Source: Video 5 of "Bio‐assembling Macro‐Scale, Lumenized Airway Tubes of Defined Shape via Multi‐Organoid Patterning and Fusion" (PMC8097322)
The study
The authors grow organoids from adult mouse tracheal epithelial cells, pack many of them into shaped moulds to make multi-organoid aggregates (MOAs), culture these floating without a solid matrix, and study how they behave and what they can be used for.

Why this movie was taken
It tests one use, connecting an MOA tube to a fluidic device. The tube sits in the central culture space of a PDMS chip (a punched hole about 4 mm wide), surrounded by Matrigel. Two pulled glass pipettes, an inlet and an outlet, enter from opposite sides to cannulate it and are connected to a peristaltic pump that drives culture medium. Single panel, transmitted light on an upright Olympus SZX16 microscope; no fluorescent marker is described, so the purple tint is not a reporter. Playback is stated to be real time; no clock is printed, and the frame interval and flow rate are not given. Scale bar 1 mm.

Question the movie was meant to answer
How, if at all, do the size and shape of the MOA tube change while medium is pumped through the pipettes?

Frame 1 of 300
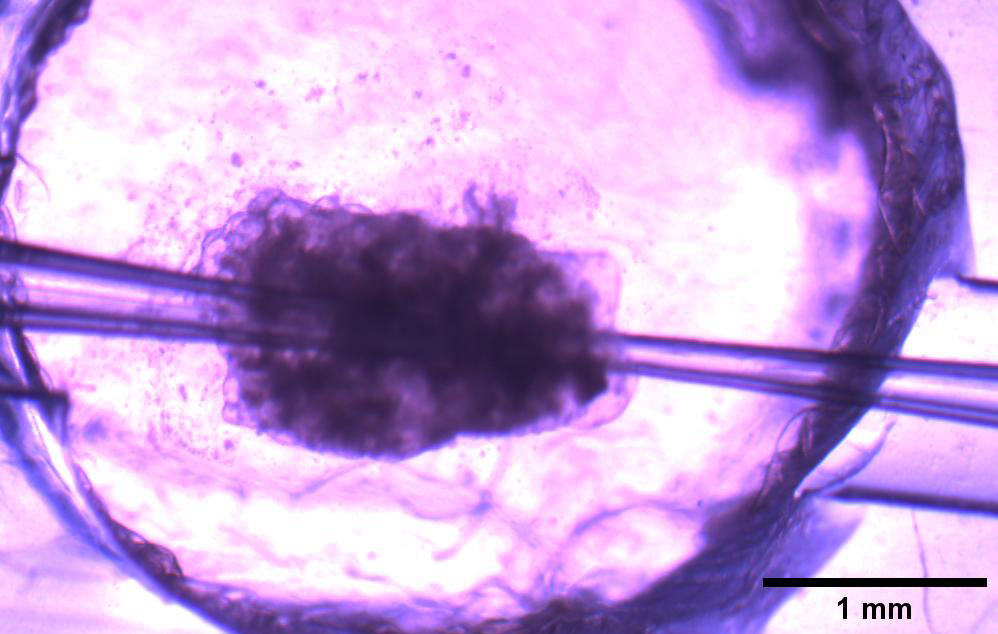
The tissue is a tube built from many mouse tracheal organoids, each of which began as adult airway epithelial cells, probably including basal cells, the trachea's main stem cells. In other work, single mouse tracheal basal cells grow into epithelial spheres with a central lumen (PMC4813333); when packed together, neighbours can adhere and fuse, joining their walls and lumens. A sealed epithelium, held by cell-cell junctions and the cytoskeleton, could hold pressure and stretch when fluid enters. With no muscle or cartilage described, stiffness should come from the cells, any matrix they deposit and the surrounding Matrigel.

The experiment asks whether pumped medium deforms this wall. Pulsatile pressure in a connected, reasonably tight lumen should swell the tube and let it recoil; a leaky or blocked lumen, or a stiff wall, would mute this.

The tube is now about 1.7 mm long and 1.1 mm wide, with a pipette entering each end. Its dense cell layers block most light, hiding the lumen, while thinner, paler material fringes the lobed margin, perhaps individual organoid walls or gel. The outline gives a baseline, but one frame cannot show whether the wall is relaxed or already pressurised, or which pipette is the inlet.

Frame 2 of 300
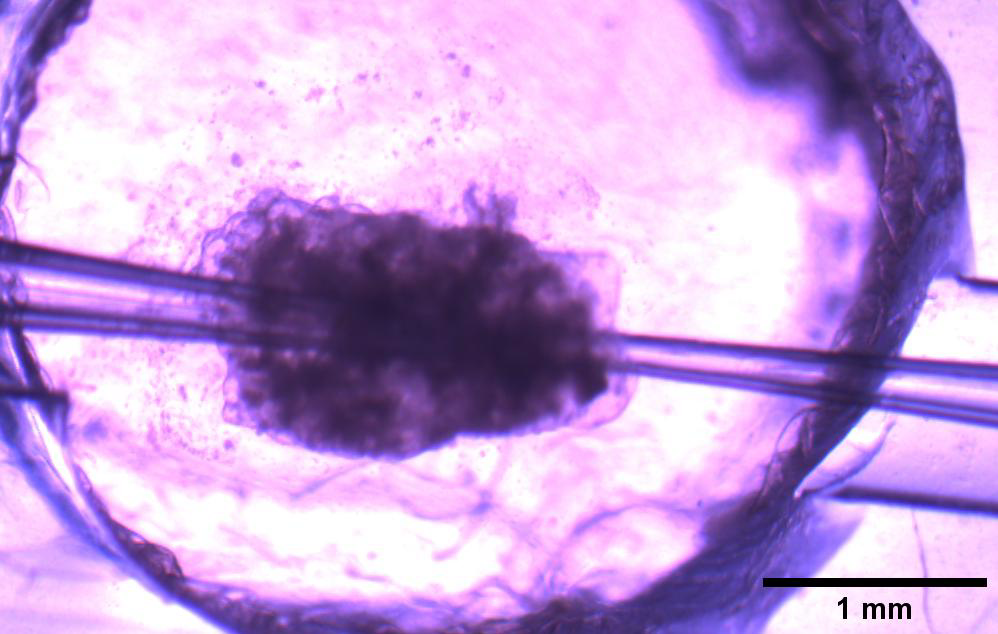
The tube wall holds its shape over this single frame step: its lobed margin, the thin fringe at both ends and the small tufts projecting from one flank all keep their positions relative to the pipettes, and the tube's width is unchanged. The epithelium therefore shows no measurable stretch or recoil yet.

That says little about its stiffness. In real-time playback, neighbouring frames are probably only a fraction of a second apart, short compared with a typical peristaltic pump stroke, so the wall could be between pulses or changing too slowly to detect here. A steady internal pressure already balanced by wall tension and the surrounding Matrigel would look the same, as would a leaking or blocked lumen. Telling these apart needs a longer stretch of pumping.

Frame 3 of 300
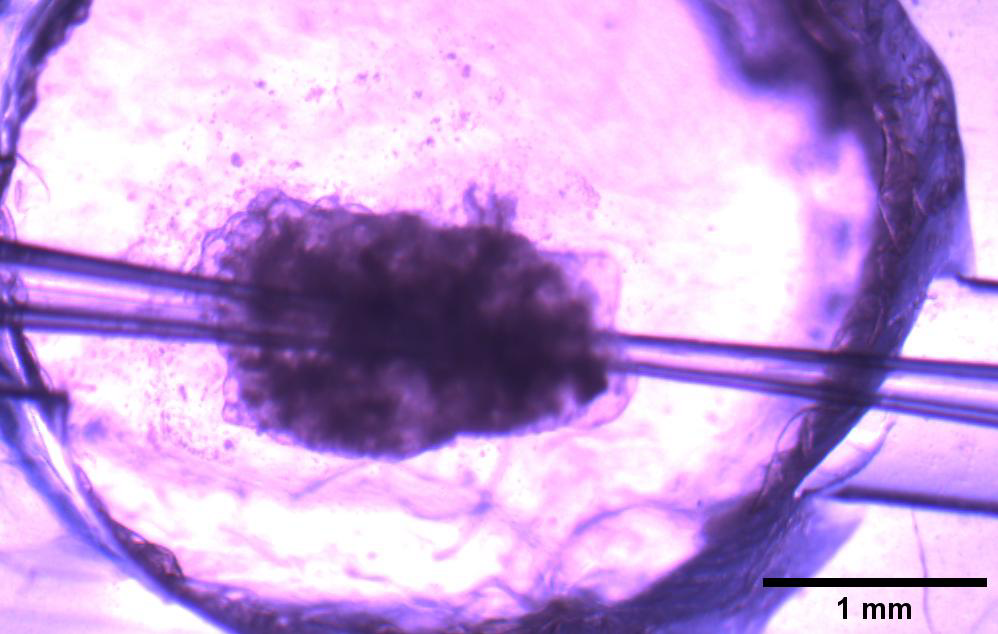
The tube wall is still holding its shape: the flanks, the tufts and the thin fringe at both ends keep their positions relative to the pipettes, so the epithelium shows no measurable stretch or recoil. Three neighbouring frames still probably cover too little time to reveal a pump stroke, so this does not separate a stiff wall from one at steady pressure or one between pulses.

The cannulation itself bears on how pressure would reach the cells. The wider pipette can be followed about 0.5 mm into the tissue before the dense cell layers hide it, whereas the narrower one is lost at the opposite end. If both tips open into a shared lumen, medium would load the wall mainly between them, while the tissue around each shaft would have to act as the seal. A single projected view cannot confirm that either tip lies inside the lumen.

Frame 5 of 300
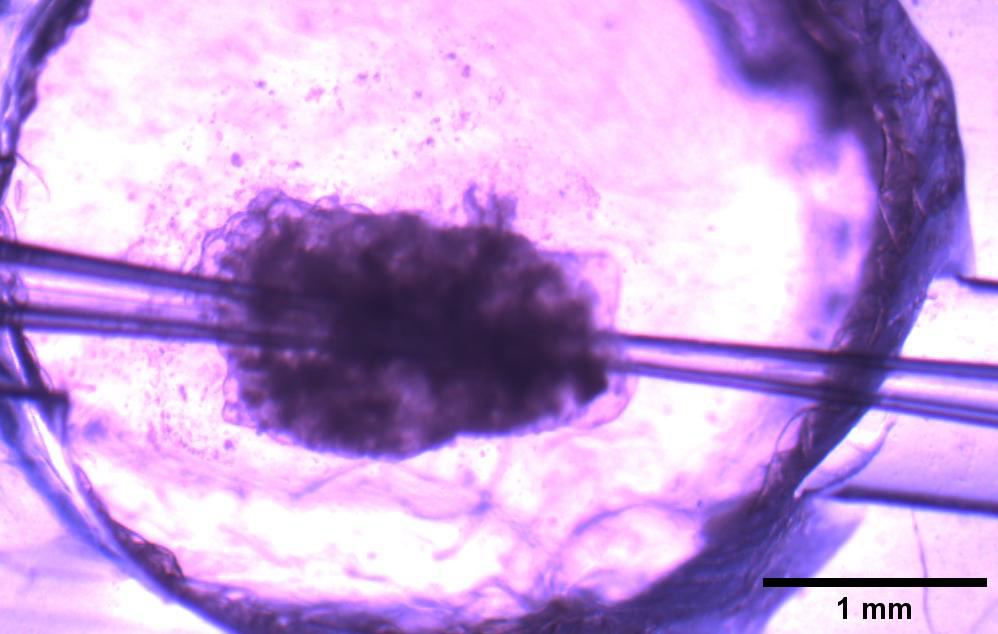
The tube wall is still unchanged across these two further frame steps: the flanks, tufts and thin end fringes stay in register with both pipettes, so the epithelium shows no resolvable swelling or recoil. The longer this stillness lasts, the more likely it becomes that pumped flow has not yet reached the lumen, though a steady pressure would look the same. It remains a baseline rather than evidence of a stiff wall.

The tissue's transparency is a second, weaker readout. If pressure stretched the wall, its cells should flatten and the wall thin, letting more light through, and neighbouring organoids might shift relative to one another. The paler patches among the dense cell masses keep their shape and contrast, which gives no sign of either change. Light passes through both walls and whatever fills the lumen, however, so a small inflation could go undetected.

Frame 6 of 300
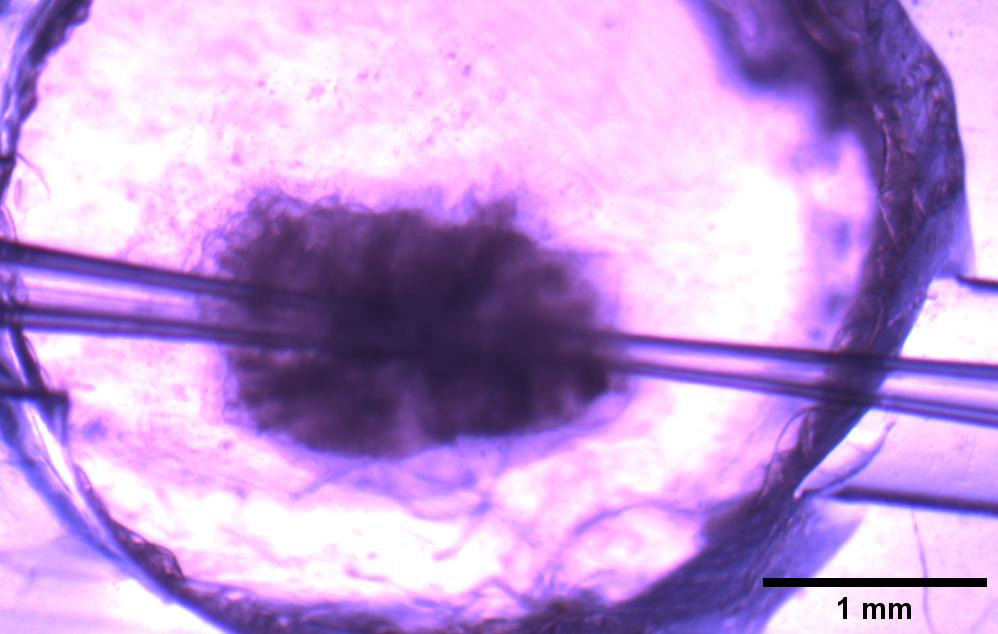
The tube begins to inflate, its first response, within a single frame step as pumped flow probably reaches the lumen. Both flanks start outward: the dense margin has moved about 0.03 mm on the tufted side and up to about 0.1 mm on the opposite side near the narrower pipette, and pale blurred bands extend beyond it. A wall moving outward during the exposure, or blended video frames, would leave such bands. The organoid masses lose their crisp edges and the pale patches between them smear, while both pipettes and the chamber rim stay sharp, so a general loss of focus is unlikely.

The thin end fringes and flank tufts blur with the wall, and particles in the nearby gel fade too, so the Matrigel is being pushed along with the tissue. Opposite flanks moving apart point to fluid entering the lumen rather than to the whole tube being shifted by medium leaking around a pipette. Whether the wall is being stretched elastically or merely pushed aside will be clear only if it recoils.

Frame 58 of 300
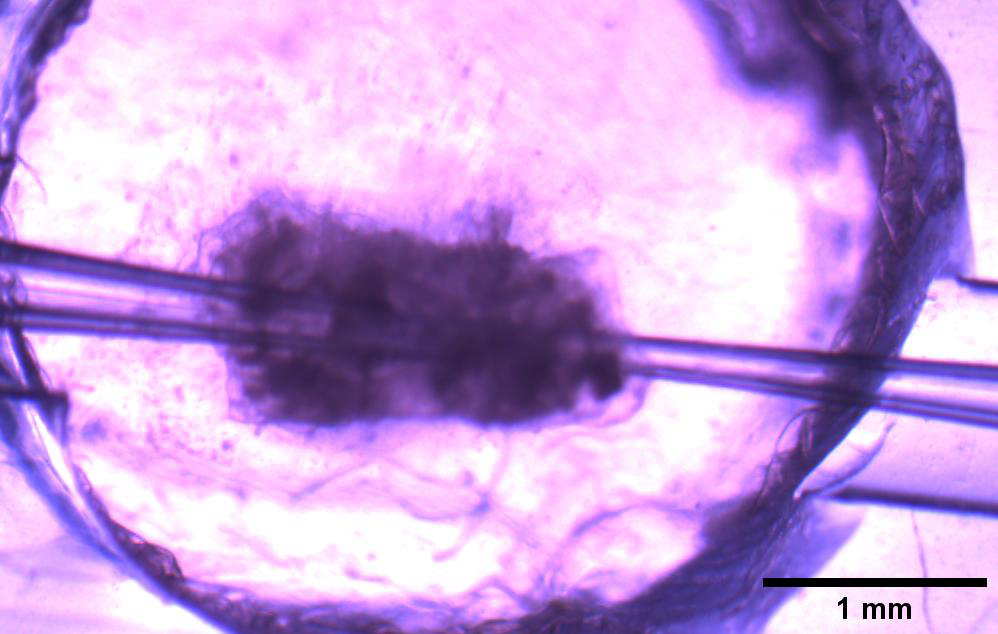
The tube is behaving as a distensible, fluid-holding vessel, but its first fillings also carried gas. In frames 7-10 it swelled from about 1.1 to 1.55 mm across its middle and from about 1.7 to 2.1 mm in length, the largest stretch so far. Round, dark-rimmed bodies appeared inside it, two of them about 0.5 mm across, and faded as it emptied. They are almost certainly air bubbles swept in as flow began. Smaller ones returned with the next two strokes, one lay within the wider pipette's bore, and all were gone by about frame 22. They reveal a cavity at least 0.5 mm wide that probably communicates with that pipette. In other work, bubbles passing over lung epithelial cells injure them by shear (PMC7813943); injury cannot be read here.

The strokes then settled. By about frame 40 the middle cycled between about 0.8 and 1.2 mm, while length changed only about 0.1 mm. In frame 58 the tube is narrowing. The two flanks move in opposite directions between stationary pipettes, so this is a volume change, not drift. Pale windows between the dense organoid masses open on filling, as expected if the wall thins or folds spread open.

The tube now collapses well below its opening width, so pump suction probably empties it further than elastic recoil alone. The shrinking strokes could reflect loss of compressible air, softening of wall and gel, or the pump settling.

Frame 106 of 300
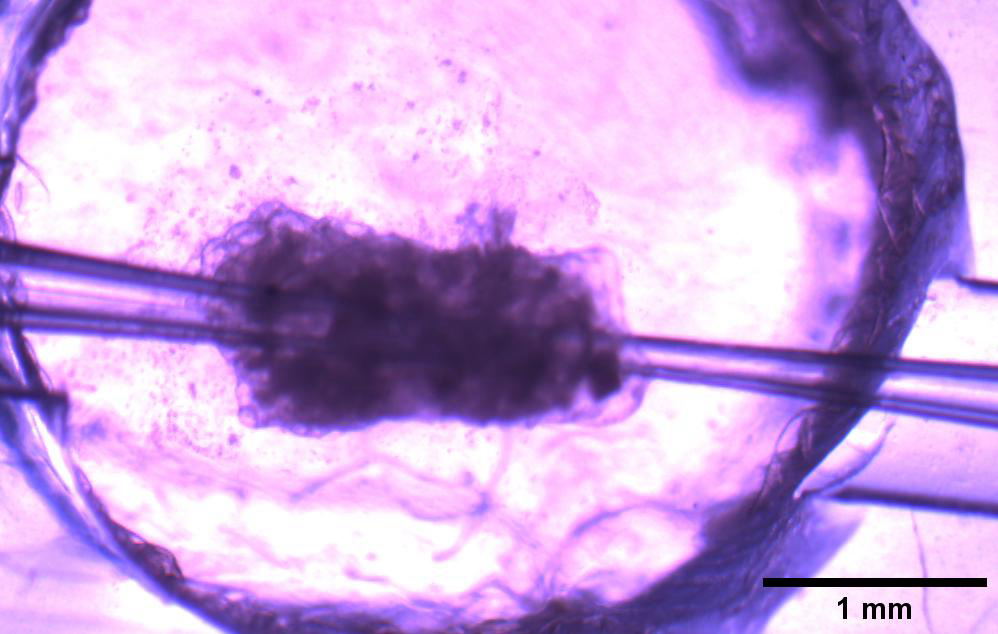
The tube keeps cycling like an elastic vessel with little lasting change. After many pulses its middle still collapses to about 0.8 mm and refills to about 1.2 mm, while its length changes only about 0.1 mm. If its cross-section is roughly round, that about doubles its area, so the wall stretches mainly around its circumference or unfolds. The pipettes probably help restrain the ends.

Filling spreads over about two frame steps, but emptying is mostly finished in one. Elastic recoil, probably aided by pump suction, would explain this. When full, the flank bulges most beside a large pale window, suggesting that thinner wall there yields more. The window nearly disappears on collapse as the dense organoid masses close up, and no persistent gap marks a tear.

A cycle takes about five frames, about as long as the steady opening stretch, and the opening width lies between the present full and collapsed widths. The tube was therefore probably resting with no pulsatile flow at first, rather than caught between strokes or held full.

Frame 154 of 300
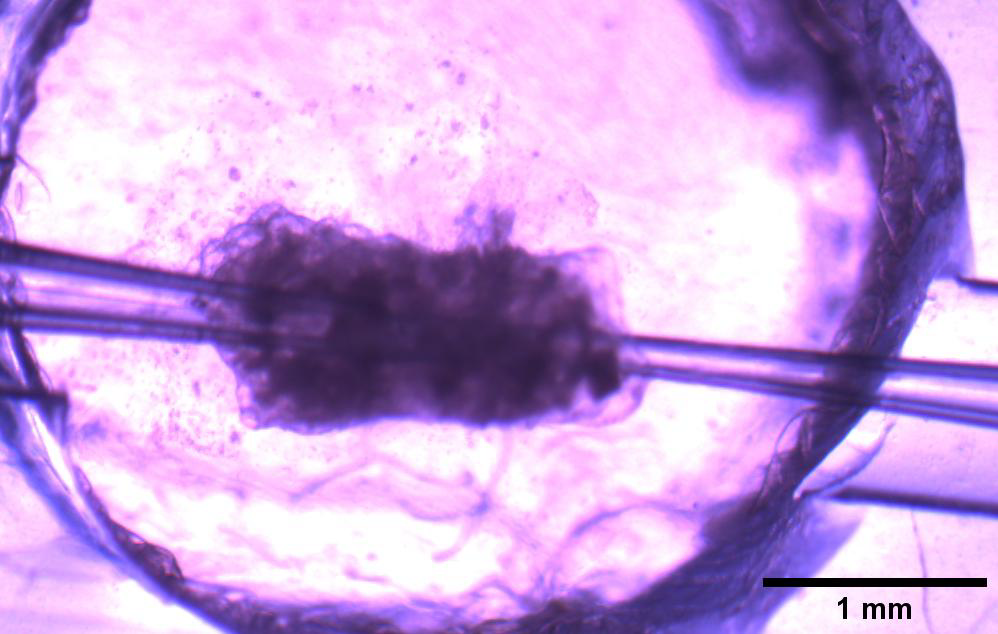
The tube wall keeps inflating and recoiling with no clear fatigue. After about nine more cycles, the collapsed outline, flank tufts and end fringes match the earlier state at about 0.8 mm across the middle, and pulses still fill it to about 1.1-1.2 mm, the spread probably depending partly on which moment of the brief peak a frame catches. Lasting cell rearrangement or a growing tear should have shifted the collapsed limit, so the deformation looks mainly elastic over this short period.

The two flanks do not fill together. The tufted flank reaches nearly full displacement first, while the opposite flank stays indented at its middle and then bulges as its pale window opens. That late region may be a fold that needs more pressure to open, or may sit where gel or local flow delays it.

The wall then collapses quickly and stays narrow for about two of five frames. This plateau suggests a minimum volume set by packed cells, the pipettes or the pump's low-pressure phase.

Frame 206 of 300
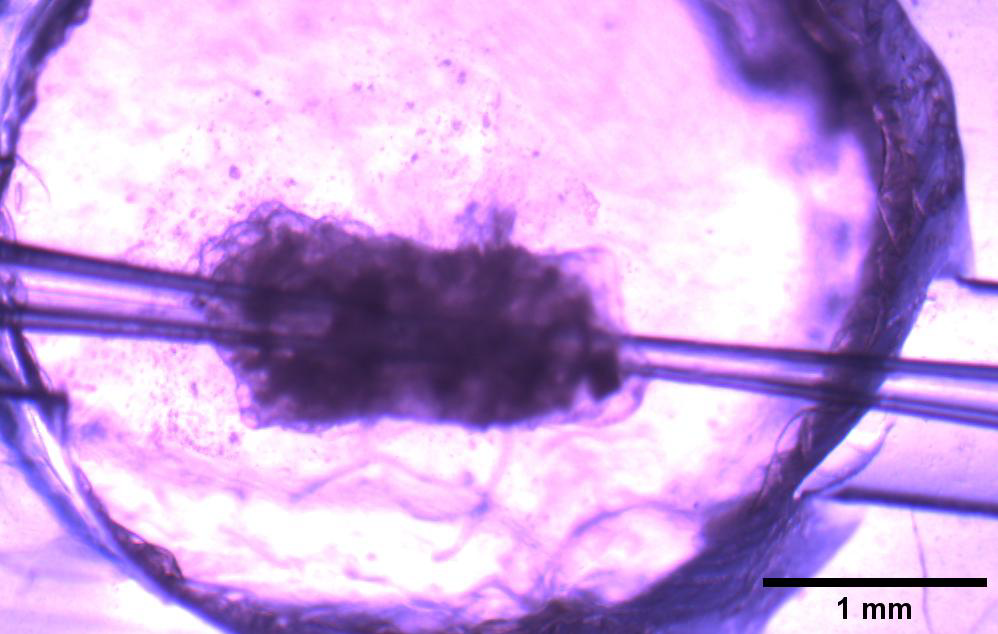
The tube still recoils to the same collapsed shape, about 0.8 mm across its middle, but one stretch of wall is filling less reliably. After about ten more pulses the flank tufts, end fringes and arrangement of dense organoid masses are unchanged in the collapsed state. The order also repeats: the tufted flank expands first, and the middle of the opposite flank stays indented and bulges late. In some pulses it still moves out almost 0.2 mm, but in others, as around frames 182 and 203, it gains only about 0.05 mm before the tufted flank falls back. A late, brief opening could be missed between frames, yet the weak pulses suggest that this fold is becoming harder to open while the rest of the wall stays compliant.

At full expansion, the thinned or unfolded wall lets the wider pipette's shaft be followed further, to roughly 1 mm inside the tissue. It stays put while the wall moves around it, which supports placement within the lumen, though one projection cannot prove it. The tissue has evidently kept a working seal, but slow leakage could be masked by pump refilling.

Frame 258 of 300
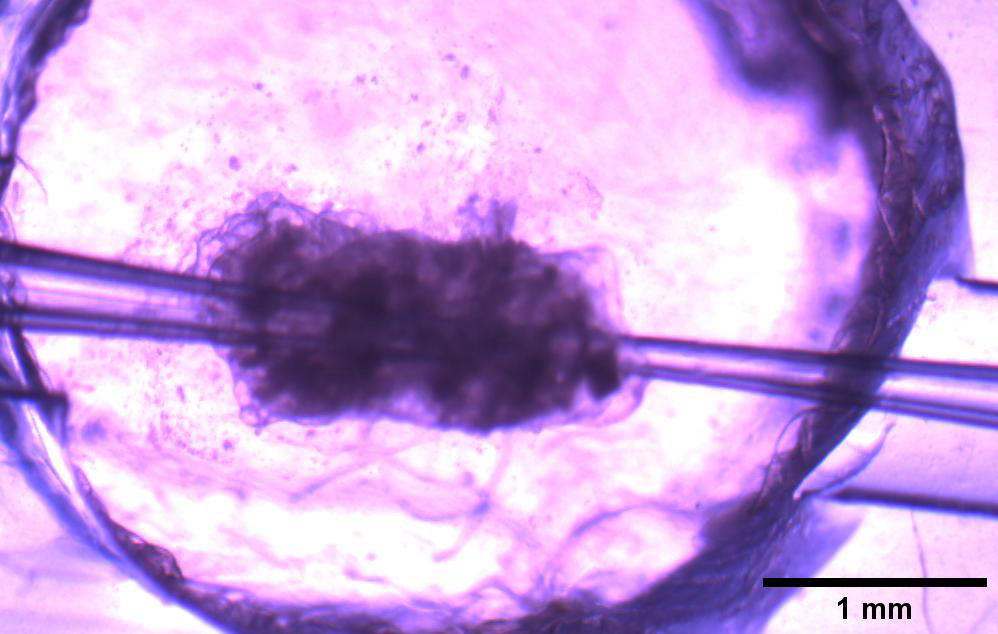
The tube keeps pulsing with no visible tear, but its deformation has become one-sided. The middle of the flank opposite the tufts opened well only around frames 208 and 224 among about ten pulses; in the others it moved out only about 0.03-0.05 mm while the tufted flank still travelled about 0.15-0.2 mm. The middle now widens from about 0.84 to only about 1.0 mm, against almost 1.2 mm earlier. Too many consecutive pulses are weak for the peak simply to be falling between frames. The isolated opening at frame 224 was complete, so that wall can still unfold, as expected of a fold that stays buckled until pressure suffices to pop it out.

The collapsed shape is shifting too. A pale notch lies beside a dense organoid mass that bulges slightly, and the flank toward the wider pipette has crept inward about 0.03 mm. The tufted flank rests about 0.04 mm farther out, and gel particles outside it have shifted the same way. The tube therefore seems to be tilting its compliance toward the tufted side rather than simply stiffening.

A ring-shaped body about 0.1 mm across, probably a small bubble, appears over the lumen in frame 228, so some gas may still be passing.

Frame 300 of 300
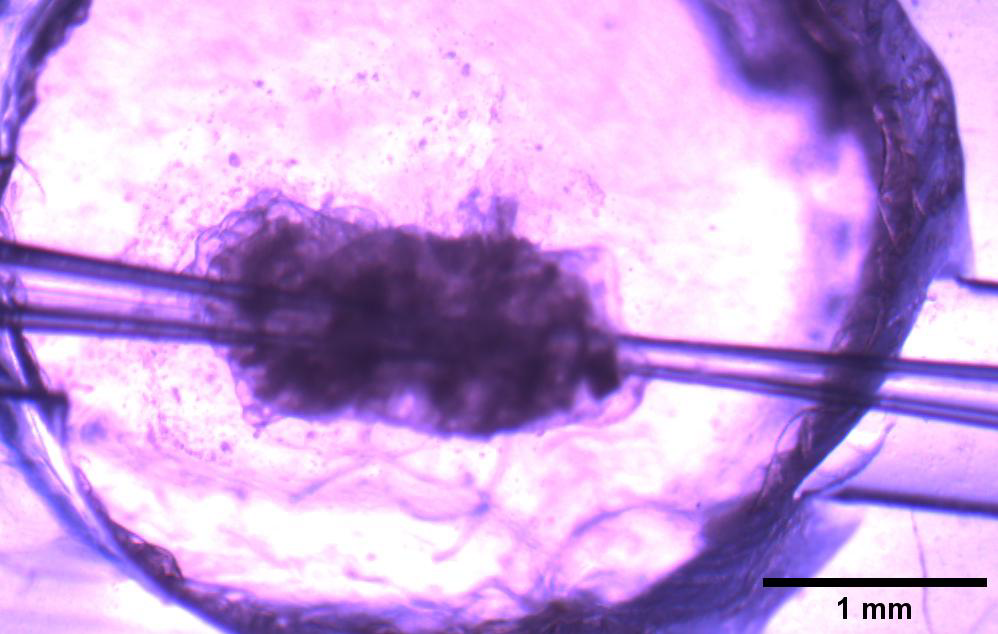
The tube ends the recording still filling and recoiling after about eight more pulses, with no visible tear and almost constant length, but now mainly through one flank. The indented flank opposite the tufts moved out once more near frame 271, by about 0.08 mm, and then almost stopped. Over the same pulses the tufted flank's stroke grew from about 0.12 to 0.22 mm, so the wall that still yields is probably taking up the fluid the folded wall no longer accepts. Maximum width reaches about 1.1 mm as pale windows open between the dense organoid masses. The tufted wall is probably thinner, more folded or held by softer gel.

Gel particles beside it streak outward with the tissue and fall back, so the Matrigel is also loaded and probably helps push the wall in. They return slightly farther out than before, which suggests slow creep.

The collapsed tube keeps its general shape, but the bulge opposite the tufts sits about 0.03 mm farther out beside a persistent pale notch. Retained medium, creep or altered lumen pressure could explain this. The movie supports repeated distension, but short pumping cannot establish long-term durability or a leak-free seal.

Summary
The tube is a wall of fused mouse airway organoids that holds fluid well enough to act as a distensible vessel. Pumped medium stretches or unfolds the wall, and elastic recoil, probably aided by Matrigel and pump suction, narrows it.

The tube is steady in frames 1-5, about 1.1 mm wide, probably before flow reaches it. It swells from frame 6 and peaks at frames 9-10, about 1.55 mm wide and lengthened from about 1.7 to 2.1 mm. Round, dark-rimmed bodies, almost certainly air bubbles up to about 0.5 mm across, fill part of the lumen then and clear by about frame 22. Pulses recur every 5.2 frames, about 56 in all. Over roughly 40 frames the full and collapsed widths both fall, the collapsed width to well below the opening width. A fairly stable regime follows, with the middle cycling between about 0.8 and 1.2 mm while length changes only about 0.1 mm.

Later, the wall deforms unevenly. The flank opposite the tufts opens less reliably from about frame 180, gives mostly small strokes after about frame 209, and nearly stops at its middle after frame 271. The tufted flank keeps filling and ends with a larger stroke, about 0.2 mm.

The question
Pumping makes the tube widen and narrow repeatedly, by about half its collapsed width at mid-tube in the stable regime, while its length changes only by several per cent. The first strokes are larger in both directions. The movie answers this clearly for repeated, pulsatile distension: the collapsed tube in frame 60 is narrower, and the filled tube in frame 57 wider, than in frames 1-5. Shape changes too: flanks bulge unequally, pale windows open between dense organoid masses, and by frame 300 one flank is notched beside a bulge.

The movie answers only partly whether the wall is fully elastic, because the early settling and late local loss of motion show that limits shift. Without pressure, flow rate or time, it cannot give stiffness or prove a leak-free seal.

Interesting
1. One stretch of wall stops pulsing while the tube still fills, and the opposite flank's stroke then grows. Isolated larger openings at frames 224 and 271 suggest a fold that buckles inward and occasionally pops open; obstruction or local gel changes could also explain it. The observation is fairly secure, the cause uncertain. Optical sectioning with membrane and junction labels during pumping would test it.

2. The first strokes are the largest and coincide with bubbles in the lumen. Air entering at pump start may have overfilled the tube, and its clearance may explain part of the later decline. The decline continues after the last early bubbles, so viscoelastic conditioning of cells, matrix and gel, leakage or the pump settling may contribute. I am confident of the bubbles and of the trend, not of the cause. Starting with a bubble-free line, recording pressure, then resting and re-pumping would separate these; a live/dead stain would test for bubble injury.

3. After about frame 210, a faint line in the gel drifts away from the retreating flank, still oscillating. A similar line shows around frames 45-70, when the flank is also drawn in, so it may be an existing fibre or gel margin that is uncovered again. Fluid collecting between wall and Matrigel, or detaching gel, is also possible. My confidence is low. Fluorescent dextran in the lumen and beads in the gel would show leakage and gel strain.

